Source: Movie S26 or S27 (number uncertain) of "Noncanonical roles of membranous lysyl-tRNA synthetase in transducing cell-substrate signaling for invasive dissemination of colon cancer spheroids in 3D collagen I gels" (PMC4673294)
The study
The authors change the level of KRS in human colon cancer cells, grow the cells as spheroids, embed them in 3D collagen I gels (2 mg/ml) and film them, testing what KRS, the kinases ERK1/2, FAK and the adhesion protein paxillin do in cell behaviour.

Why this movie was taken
By file order it belongs to a set (S25 to S30) comparing KRS-expressing HCT116 spheroids with KRS-suppressed (shRNA) HCT116 clones stably transfected with ERK, paxillin or both. Which of these conditions is shown is unsure; no label in the frames says. One greyscale panel, transmitted-light appearance, with no fluorescent marker visible. In this series filming starts about 3 h after embedding. The printed clock runs from 00:00 to 001:02:59, read as days:hours:minutes, so about 27 h. The supplement's stated frame interval does not fit this clock, so the true interval is unsure. Scale bar 40 µm.

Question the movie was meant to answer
How do the spheroid and its cells behave in the gel over about a day, and do shape, outline or cell positions change?

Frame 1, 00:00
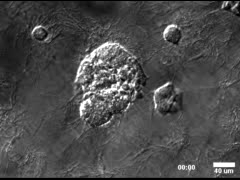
The system is a colon cancer spheroid, a clump of HCT116 epithelial cells held together by cell-cell adhesion and surrounded by fibrillar collagen I. Its outermost cells face a choice between staying attached to their neighbours and gripping the matrix. In other work, integrins bind collagen and recruit FAK and paxillin to adhesions, and ERK signalling helps those adhesions turn over, so that cells can protrude, pull and loosen from neighbours. The study asks whether KRS feeds this pathway, and whether ERK or paxillin can restore the behaviour when KRS is suppressed. The frames do not say which condition this is.

About 3 h after embedding, the spheroid is compact and about 150 µm long. A cleft divides it into a larger and a smaller lobe, probably two aggregates that joined or one that is unevenly packed. Its border is mostly smooth, with small bumps on the flank facing the neighbouring cluster, and no cell clearly extends into the gel. Fibres run outward beside the smaller lobe, but one frame cannot show whether cells are pulling them. Nearby lie a cluster of about 50 µm and two round bodies of about 30 µm, large for single HCT116 cells and so possibly tiny clusters. Neither round body shows an obvious protrusion. This is the baseline for any spreading or dispersal.

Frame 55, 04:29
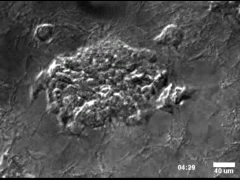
The spheroid has switched from a compact ball to a spreading sheet-like mass, so its cells are now gripping the surroundings and sliding past one another while mostly staying joined. It widens from about 130 to 220 µm but lengthens only slightly. A doubling of HCT116 cells usually takes most of a day, so spreading and rearrangement, not division, must explain most of this. The flank away from the neighbouring cluster advances within the first hour, and the opposite flank follows. After about 3 h the smooth border breaks into ragged protrusions, and by 04:29 an elongated cell or small group is partly separated at the first flank.

The cells also pull on the collagen: fibres near the first flank and below the cluster shift roughly 3-5 µm toward the cells, while distant fibres move only about 1 µm. Other tumour spheroids contract collagen in this way (PMC7192581). Integrin adhesions and actomyosin probably transmit the force, though neither is labelled. Cell outlines emerge inside and the cleft blurs, suggesting flattening and looser packing. The cluster extends pointed protrusions and nearly touches the spheroid. One round body polarises between about 2 and 3 h, whereas the other stays round. The condition remains unidentified.

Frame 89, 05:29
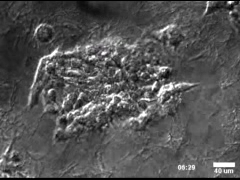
The spheroid now consolidates more than it expands, and its cells connect with neighbours instead of scattering. By the printed clock, which reaches 06:29 (about 2 h), the total span of spheroid plus adjacent cluster grows only from about 310 to 320 µm. The cluster makes contact by about 05:29, then fills the gap and becomes continuous with the spheroid, while keeping a tapered protrusion pointing away. New cell-cell junctions probably form there, though unlabelled contrast cannot separate adhesion from overlap. On the same side, the spheroid margin also reaches the polarised body.

The opposite flank first throws out several pointed protrusions with gaps between them, then resolves by 06:29 into a straight edge about 90 µm long. The elongated cell or group I called partly separated therefore stays in, or rejoins, the mass. Such an edge suggests tension between adhesion points, possibly from an actomyosin bundle. Inside, cells keep exchanging positions. The other round body remains round, so exposure to collagen alone has not made it polarise.

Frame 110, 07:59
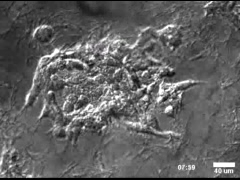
The mass switches from consolidating back to protruding, now through a few elongated, multi-micrometre arms rather than a broad front. Over about 1.5 h on the printed clock, the total span grows modestly, from about 310 to 340 µm. The clearest event is beside the former cluster: a projection appears along the spheroid's lower margin by 06:59, and its tip advances roughly 45 µm in the next hour. Its straight course suggests traction along aligned collagen, though the fibre and cell body cannot be fully separated.

A gap opens between this arm and the cluster, so the continuous join I described is only partial and still remodelling. A rounded body of about 15 µm sits at that edge from 07:29, possibly a rounded-up cell or a large bleb. On the far flank, the straight edge roughens and its end tapers outward, while neighbouring cells elongate, opening a cleft. No cell clearly detaches, so cell-cell adhesion probably still restrains dispersal. The round body remains unpolarised.

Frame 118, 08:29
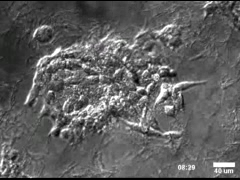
The mass is remodelling its grip on the matrix without gaining ground: over one 30 min step its span holds at about 335-340 µm while protrusions retract in some places and reorganise in others. The lower arm, which advanced about 45 µm in an earlier hour, stalls with its tip in place, so its adhesions probably hold while forward extension pauses. A short side process now links the arm's base to the mass, perhaps a cell bridging the gap or a new branch. In the former cluster, a cell narrows into a spindle, keeping its long outward process and sending a tapered end back along the gap, as expected of a cell pulled between two anchor points.

On the far flank, the thin tip of the tapered edge shortens, the forked cell beside it becomes more compact, and the finger-like protrusions below give way to rounded bumps. Actomyosin contraction after adhesion release probably explains this. Interior outlines also rearrange, and no cell clearly detaches. The isolated round body remains unpolarised.

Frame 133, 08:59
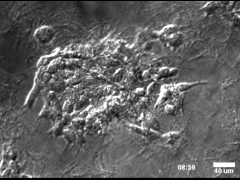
The mass keeps trading protrusions for new ones without gaining ground: its span stays near 335 µm, and both the lower arm's tip and the former cluster's long process hold position, so these anchor points outlast the cell shapes between them. Beside the arm, the slender side process shortens to a stub while a broad, rounded cell or lamella bulges into the angle between arm and mass. That favours a cell moving or spreading into the gap over a stable branch. The arm's shaft now looks thinner and its end bulkier, with short spikes, perhaps because cytoplasm or a cell body has shifted outward.

On the far flank, the rounded bumps give way again to short, pointed protrusions, so the earlier retraction was one phase of a cycle, probably of actin-driven extension and actomyosin contraction. Inside, the dark cleft near the former cluster closes as cells rearrange. No cell clearly detaches, and the isolated round body remains unpolarised.

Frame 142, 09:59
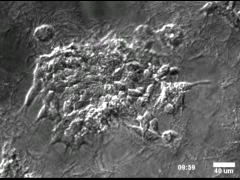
The mass regains a little ground, with thin processes reaching farther while cell bodies behind them contract. Its span grows from about 335 to 350 µm, mostly because the far flank's tapered edge sends out a fine tip and the former cluster's long process lengthens slightly. Below that edge, the short pointed protrusions become a scalloped front by 09:59, with sharp corners joined by inward-curving margins. In other spreading cells, such arcs form where contractile actin pulls the membrane between fixed adhesions, so these corners are probably new collagen grips that outlasted the earlier cycling.

The lower arm does the opposite: its spiky end rounds into a compact body by 09:59, probably through partial loss of adhesion, while remaining linked to the shaft. The lamella in the angle first rounds, then gives way to a branched, slender form beside an oval body. These could be two cells sorting apart; division cannot be established. No cell clearly detaches, and the isolated round body stays unpolarised.

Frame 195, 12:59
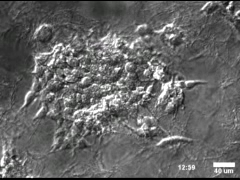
Cells at the ends of the protrusions now take on a migratory, spindle shape, and one comes close to leaving the mass. The compact body at the lower arm's tip re-extends between about 10:30 and 11:30, then lengthens more slowly into a spindle about 65 µm long. Its rounding was therefore a reversible phase, probably weakened adhesion followed by new collagen grips at both ends. The link to the arm thins until separation looks likely, although a fine straight strand, perhaps a tensed fibre or a retraction fibre, still runs back toward the mass. The cells left behind in the arm cluster into a rounded group.

Not every margin cell keeps its shape: beside the former cluster, two neighbouring oval cells change together. By 11:29 the inner one gives way to an irregular, strongly refractile clump about 20-25 µm across, while the outer one loses contrast. Cell death with shrinkage would fit, but strong contraction or a shift in depth remains possible. The former cluster's long process first thins and shortens slightly, then thickens after about 12:00, as if a cell body is moving into it. On the far flank, a cell body bulges near the tip of the edge. Span stays near 350 µm, and the isolated round body remains unpolarised.

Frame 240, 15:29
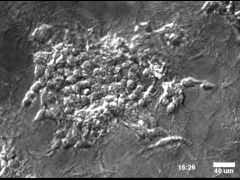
Cells at the margin keep exploring the gel but stay linked, and by the printed clock, which reads 16:29 (about 3.5 h later), the span has grown only from about 350 to 360 µm. The former cluster's process, which had thickened, resolves after about 14:30 into two bodies roughly 35 µm apart, joined by a thin bridge. Its tip gains about 12 µm. A cell moving out along the track or a division could explain this.

On the far flank, the spindle cell shortens and swells, rounds by 15:59, then gives way to two adjoining bodies, the best candidate division so far, though no chromosomes are visible. The lower spindle barely advances. A cell from the rounded arm group stretches toward it from about 14:30, so the separation I thought likely is at least partly reversed by renewed contact or overlap. The isolated round body finally becomes elongated and ragged, probably as it grips collagen, so its polarisation was delayed rather than absent. Interior cells bulge more distinctly, suggesting looser packing.

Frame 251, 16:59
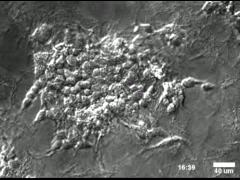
The mass keeps its grip and swaps cell shapes within a single 30 min step: its span holds near 360 µm while cells at several margins respread. On the far flank, the two adjoining bodies that followed the rounded cell lengthen and narrow into a beaded, tapered file pointing into the gel. Respreading after division would look like this, but without visible chromosomes, neighbouring cells lining up remains possible. The corner above them flattens into a straight-edged triangle, probably drawn taut between adhesions.

At the lower margin, a cell sends out a slender process roughly 35 µm long, in line with a strand already present in the gel. That suggests contact guidance, with actin-driven extension along collagen, though a fibre pulled into view could add to the apparent length.

Inside, a distinct rounded cell disappears among reshaped neighbours, so the packing remains fluid; division is unproven. The former cluster's two bodies keep their spacing and bridge, and the lower spindle narrows without advancing.

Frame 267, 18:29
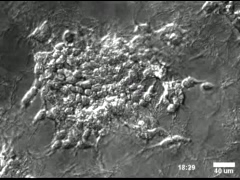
The mass holds its reach near 360 µm while margin cells contract and reshape around their anchor points, so traction is not producing net spread. On the far flank, the beaded file shortens slightly and smooths into one rod-like body on a narrow neck. That weakens my respreading-after-division reading, although daughter cells could be overlapping.

The lower margin's slender process pulls back to a short, thick stub by about 17:30 while the strand ahead of it persists, so much of the length I gave it probably belonged to collagen. Nearby cells become rounder and more distinct. Inside, a cleft lengthens from about 17:30 and remains between rows of cells, suggesting locally loosened junctions.

The formerly unpolarised body becomes angular, with sharp tips, supporting delayed collagen gripping. Near it, a round body about 20 µm wide emerges at the margin, with a smaller dark body about 20 µm to its side from 17:29. Mitotic rounding, detachment or movement into focus could explain the larger one; two bodies appearing side by side make a shift in depth harder to dismiss. The lower spindle thickens but barely advances, and the bridged pair holds.

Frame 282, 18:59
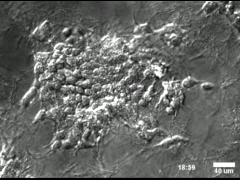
The clearest event is at the margin near the late-polarising body, where the roughly 20 µm round body gives way to a smaller one, about 15 µm wide, and a still smaller fragment between it and the mass. A second rounded body lies about 25 µm to the side, but it was already there when the first one was whole, so these two are not a pair of daughters. Unequal division, blebbing or shrinkage, or a change in depth could each leave a large and a small piece. The bodies are blurred and no chromosomes are visible, so division is not favoured over these.

Elsewhere the mass holds its span near 355-360 µm while cells change shape in place. In the former cluster, a cell body appears to fill part of the central gap as the rounded cell at its lower edge shrinks into smaller, lobed bodies, probably through local contraction and rearrangement. The interior cleft persists between rows of cells, so loosened packing there is more than a passing fluctuation. The lower spindle's outer tip pulls back slightly, whereas the bridged pair and far-flank rod keep their positions, as expected if their adhesions still hold.

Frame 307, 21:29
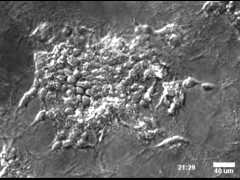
The mass keeps its overall footprint, its span rising only from about 360 to 365 µm, while cells inside loosen and those at the edge alternate between gripping and letting go. Beside the interior cleft, two adjoining cells become rounded by 20:59 and stay so at 21:29. Both were already separate, angular neighbours before this interval, so they rounded up together and need no division to explain them. Below the cleft, another cell shrinks to about half its width by 21:29, leaving dark gaps. Cortical contraction with locally weakened junctions would produce both.

On the far flank, the rod thins, curves and extends its tapered tip by several micrometres, probably renewed protrusion along collagen, while the edge above stays drawn taut. At the lower margin, the stub becomes a slender spindle. The arm cell that reached toward the lower spindle withdraws by 20:29, reopening the gap, so that contact was temporary. The spindle itself probes outward at 19:59, then pulls its tip back. Near the late-polarising body, the larger rounded body persists as a ring about 15-18 µm wide while its neighbour fades, so no respreading pair of daughters is seen there.

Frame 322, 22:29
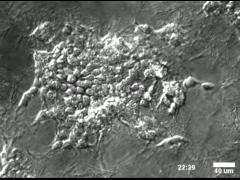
The cells inside keep sorting into separately outlined units while the mass holds its reach near 365 µm, so remodelling is now mostly internal. Around the cleft, the rows draw apart mainly by 21:59: elongated cells fan out from beside a persistent rounded cell, with dark gaps between them, and most of this arrangement remains at 22:29. Weakened junctions, cortical contraction or both could produce this. The rounded cell does not visibly divide, so rounding here need not mean mitosis.

Margin cells contract around their anchors. On the far flank, the taut corner sharpens as the edge beside it curves inward, while the wedge-shaped cell below flattens and narrows. The arm group shrinks away from the lower spindle, widening their gap, yet the spindle keeps both tips in place, probably because its collagen adhesions hold. In the gap near the former cluster, a cell becomes more lobed along its length. The bridged pair stays put, and no new cell clearly escapes.

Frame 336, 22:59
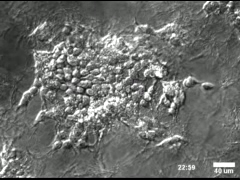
The reshaping stays mostly inside the mass, where the persistent rounded cell at the cleft gives up its round form. Over this 30 min step its roughly 17 µm body is replaced by a smaller one, about 12 µm wide and slightly displaced, while the wedge-shaped cell beside it lengthens toward the vacated spot. Division could do this, but no matched pair of daughters is clear; shrinkage, movement out of focus or neighbours squeezing in remain possible. My use of this cell as evidence against mitosis was therefore premature.

Several cells that fanned out from it become shorter and rounder, but gaps between them remain, so they probably have not rebuilt a tightly packed sheet. Contractile tension in the cell cortex, with weakened junctions, could explain both.

The edge holds: the span stays near 365 µm, the far-flank rod, taut corner and bridged pair barely move, and the lower spindle keeps both tips in place. Their collagen grips probably persist while the interior rearranges, and no new cell clearly escapes.

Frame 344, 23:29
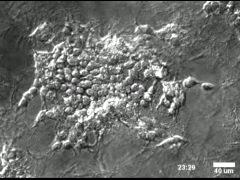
The mass keeps its collagen grip while cells along its lower flank pull together slightly and the interior reshapes little. Over this 30 min step, the granular band of cells there becomes a somewhat smoother, more continuous ridge. The dark recess beneath it, beside the base of the slender process pointing toward the arm group, was already there and stays, so the change is a modest tightening, not a newly opened gap. Local actomyosin contraction could draw these cells up, although cells shifting in depth would look similar.

Near the former cluster, compact, smooth cells about 14 µm wide keep the form they have had for hours. Rounding that lasts so long is not ordinary mitotic rounding; crowding, weak adhesion or a settled compact shape fits better. Around the cleft, most cells keep their places and dark borders, so the loosened packing persists without further dispersal.

On the far flank, the rod becomes slightly more lobed and the wedge below it narrows, yet their tips hold. The bridged pair and lower spindle also stay put, the span remains near 365 µm, and no new cell clearly escapes.

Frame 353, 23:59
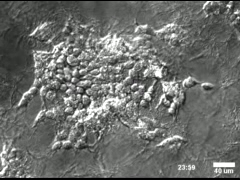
The mass mostly holds its shape over this 30 min step, with a small amount of contraction along the lower margin. There, neighbouring cells look slightly rounder and a fine downward spike from one of them is no longer clear, perhaps because weakened collagen grip lets cortical tension round the cells. The looped process beside them persists, so some attachments apparently outlast this local rounding.

On the far flank, the rod keeps both its lobed outline and its tip, and the wedge below it keeps its place. These cells now behave as if held between fixed anchor points, with little protrusion or retraction. The compact cells near the former cluster remain undivided and unchanged, as they have for hours, so their form looks like a stable state and not a step toward division. Around the cleft, cells keep their places and dark borders, while the ridge and recess below also persist. The span stays near 365 µm, the bridged pair and lower spindle hold, and no new cell clearly escapes.

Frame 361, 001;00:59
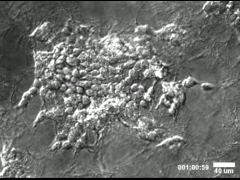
The mass stays anchored and reshapes very little: over this hour by the printed clock its span remains near 365 µm, with no clear escape. At the lower margin, the row of cells looks more lobed and a fine downward spike is visible again by 00:29 on day 2. The slight rounding there was therefore reversible, perhaps part of a cycle in which cortical contraction alternates with renewed actin-driven protrusion.

On the far flank, the rod holds its shape as well as its tip, as expected of a cell kept under steady tension between lasting collagen grips. Around the cleft, the elongated and triangular cells keep their places and dark borders, while rounded bodies become a little more distinct toward the upper margin, through either looser packing or a shift in depth.

The compact cells near the former cluster stay rounded and undivided. They have kept this form far longer than an unperturbed mitosis normally lasts, so mitotic rounding is very unlikely; a division arrest, weak adhesion or simple crowding cannot be told apart without a chromosome marker. The bridged pair and lower spindle hold.

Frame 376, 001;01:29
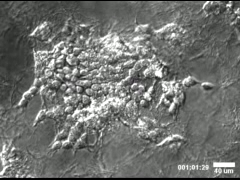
The mass stays anchored while a few individual cells reshape, most clearly along the former cluster. Over this 30 min step the span remains near 365 µm. At the former cluster's lower edge, separate small lobes give way to a smoother, elongated body, so the earlier fragmentation need not mean that cells broke up. Lobes of one cell may have drawn together through cortical contraction, or neighbours may have overlapped.

Other contours change too little to read biologically, because even still collagen fibres look slightly different in this step. The granular oval area below the compact cells, about 20 µm wide and 30 µm long, is only marginally more distinct than before. It is large for one rounded HCT116 cell, so it may be a spread cell or a small group; its granularity alone does not show death. Below the cleft, the two adjoining oval cells keep their places and dark borders.

The compact cells remain round and undivided, further weakening a mitotic explanation. The far-flank rod, bridged pair and lower spindle hold, probably through persistent collagen adhesions.

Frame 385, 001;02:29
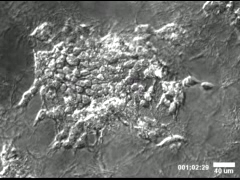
The mass stays anchored to collagen with almost no change in form: over this hour its span remains near 365 µm and most cells keep their shapes and places. The compact cells near the former cluster keep their round outlines and still do not divide, so their rounding is not a contractile phase that is ending but a form they hold. The granular oval area beside them loses some definition, and the two oval cells below the cleft barely change.

One exception lies near the upper margin, where a round body about 15 µm wide is clearest at 01:59 and already fainter by 02:29. Mitotic rounding is possible but unproven, and a brief shift in depth would look the same.

At the lower margin, the row of cells flattens a little. The far-flank rod keeps its lobed shape and its tip, and the bridged pair and lower spindle hold. Contraction and grip therefore seem balanced here: adhesions that last for hours keep the mass spread while its cells do little more than small local adjustments.

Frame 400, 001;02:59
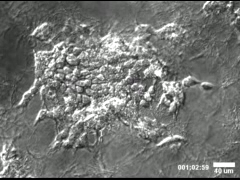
The mass ends the movie anchored to collagen and still mostly joined, and its cells now hardly move: neighbouring time points look nearly alike inside it, whereas in the first hours the cells rearranged from one to the next. Near the far flank, between the rod and the wedge, a ring-like body about 15-20 µm wide persists in a broad, smooth area, as it has for hours. It could be the nucleus-containing bulge of a flattened cell, though a low rounded cell would look similar. The round body near the upper margin fades without a clear pair of daughters, so division there remains unproven. Cells around the cleft keep their dark borders.

The span stays near 365 µm, and the rod, bridged pair and lower spindle hold their tips, as expected of lasting adhesions. Over about a day, this spheroid therefore spreads early, then extends and remodels at a falling rate, without clear single-cell dispersal. That shows collagen engagement with retained cohesion, but cannot identify the KRS, ERK or paxillin condition.

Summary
This colon cancer spheroid balances cell-cell cohesion against grip on collagen I. At 00:00 it is compact, about 130 by 150 µm. By 04:29 its cells have spread and rearranged to about 220 µm wide, too fast for division to explain most of it. Nearby collagen fibres shift roughly 3-5 µm toward the cells in that time, so the cells pull on the gel; integrins and actomyosin probably transmit the force, though no molecule is labelled. By 06:29 the adjacent cluster makes contact, and the combined span reaches about 320 µm, up from about 200 µm at the start.

Growth then slows, to about 335-340 µm by 08:29 and 365 µm by 21:29, as margin cells alternately protrude, retract and round up around lasting anchor points. From about 10:30 a cell or small group at the lower arm becomes a spindle that nearly separates, and by 11:29 a refractile clump, possibly a dying cell, forms beside the former cluster. Inside, cells become separately outlined, especially between 15:29 and 22:29. Rearrangement slows steadily, and by the end successive time points look nearly alike. The best candidate division is on the far flank at about 16:00-16:30; none is proven.

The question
The spheroid, its outline and its cell positions all change, so the movie answers the descriptive question clearly. Comparing 00:00 with 04:29 shows spreading. The 08:59 and 18:29 frames show the smooth border replaced by arms, tapered edges and spindles, and the 23:29 and final frames show distinct interior cells within a stable footprint. Nearly all cells stay in the mass. The lower spindle comes closest to leaving, but a remaining link cannot be excluded, and it hardly migrates afterward.

The wider question is not answered. The frames carry no condition label, so this movie cannot say whether KRS, ERK or paxillin causes the behaviour. Other movies of the study give some context. In the one filed just before, a similar-sized spheroid grows only about 15% in area over 28 h; in the next, the spheroid spreads nearly threefold and then holds, much like this one. In the movie that file order makes the parental HCT116 spheroid, single cells come loose within about a day. Spreading is therefore not automatic, but the gels and image conditions differ, so this is no matched control. A single view also cannot separate 3D invasion from spreading along a gel interface.

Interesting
1. Two similar round bodies respond at very different times: one polarises at 2-3 h, the other at about 14-14.5 h. They may differ in adhesion or signalling state, local collagen or contact with the approaching mass. The delay is clear; its cause is a guess. Live ERK and paxillin reporters, with fibre imaging, could test this in isolated bodies.

2. Anchor points outlast cell shapes, and eventually the shapes settle too. The late far-flank rod and the bridged pair keep their tips for hours, and inward-curving edges form between corners. Mature adhesions may hold contractile arcs. Confidence is moderate. Tagged paxillin, traction imaging and laser cutting of edges could test this.

3. Interior cells become distinct without dispersing, and some stay compact and undivided for many hours. Junctions may loosen partially, or flattening may simply expose outlines. Confidence is low to moderate. E-cadherin and membrane imaging in 3D would separate these, and a histone marker would show whether rounded cells divide.

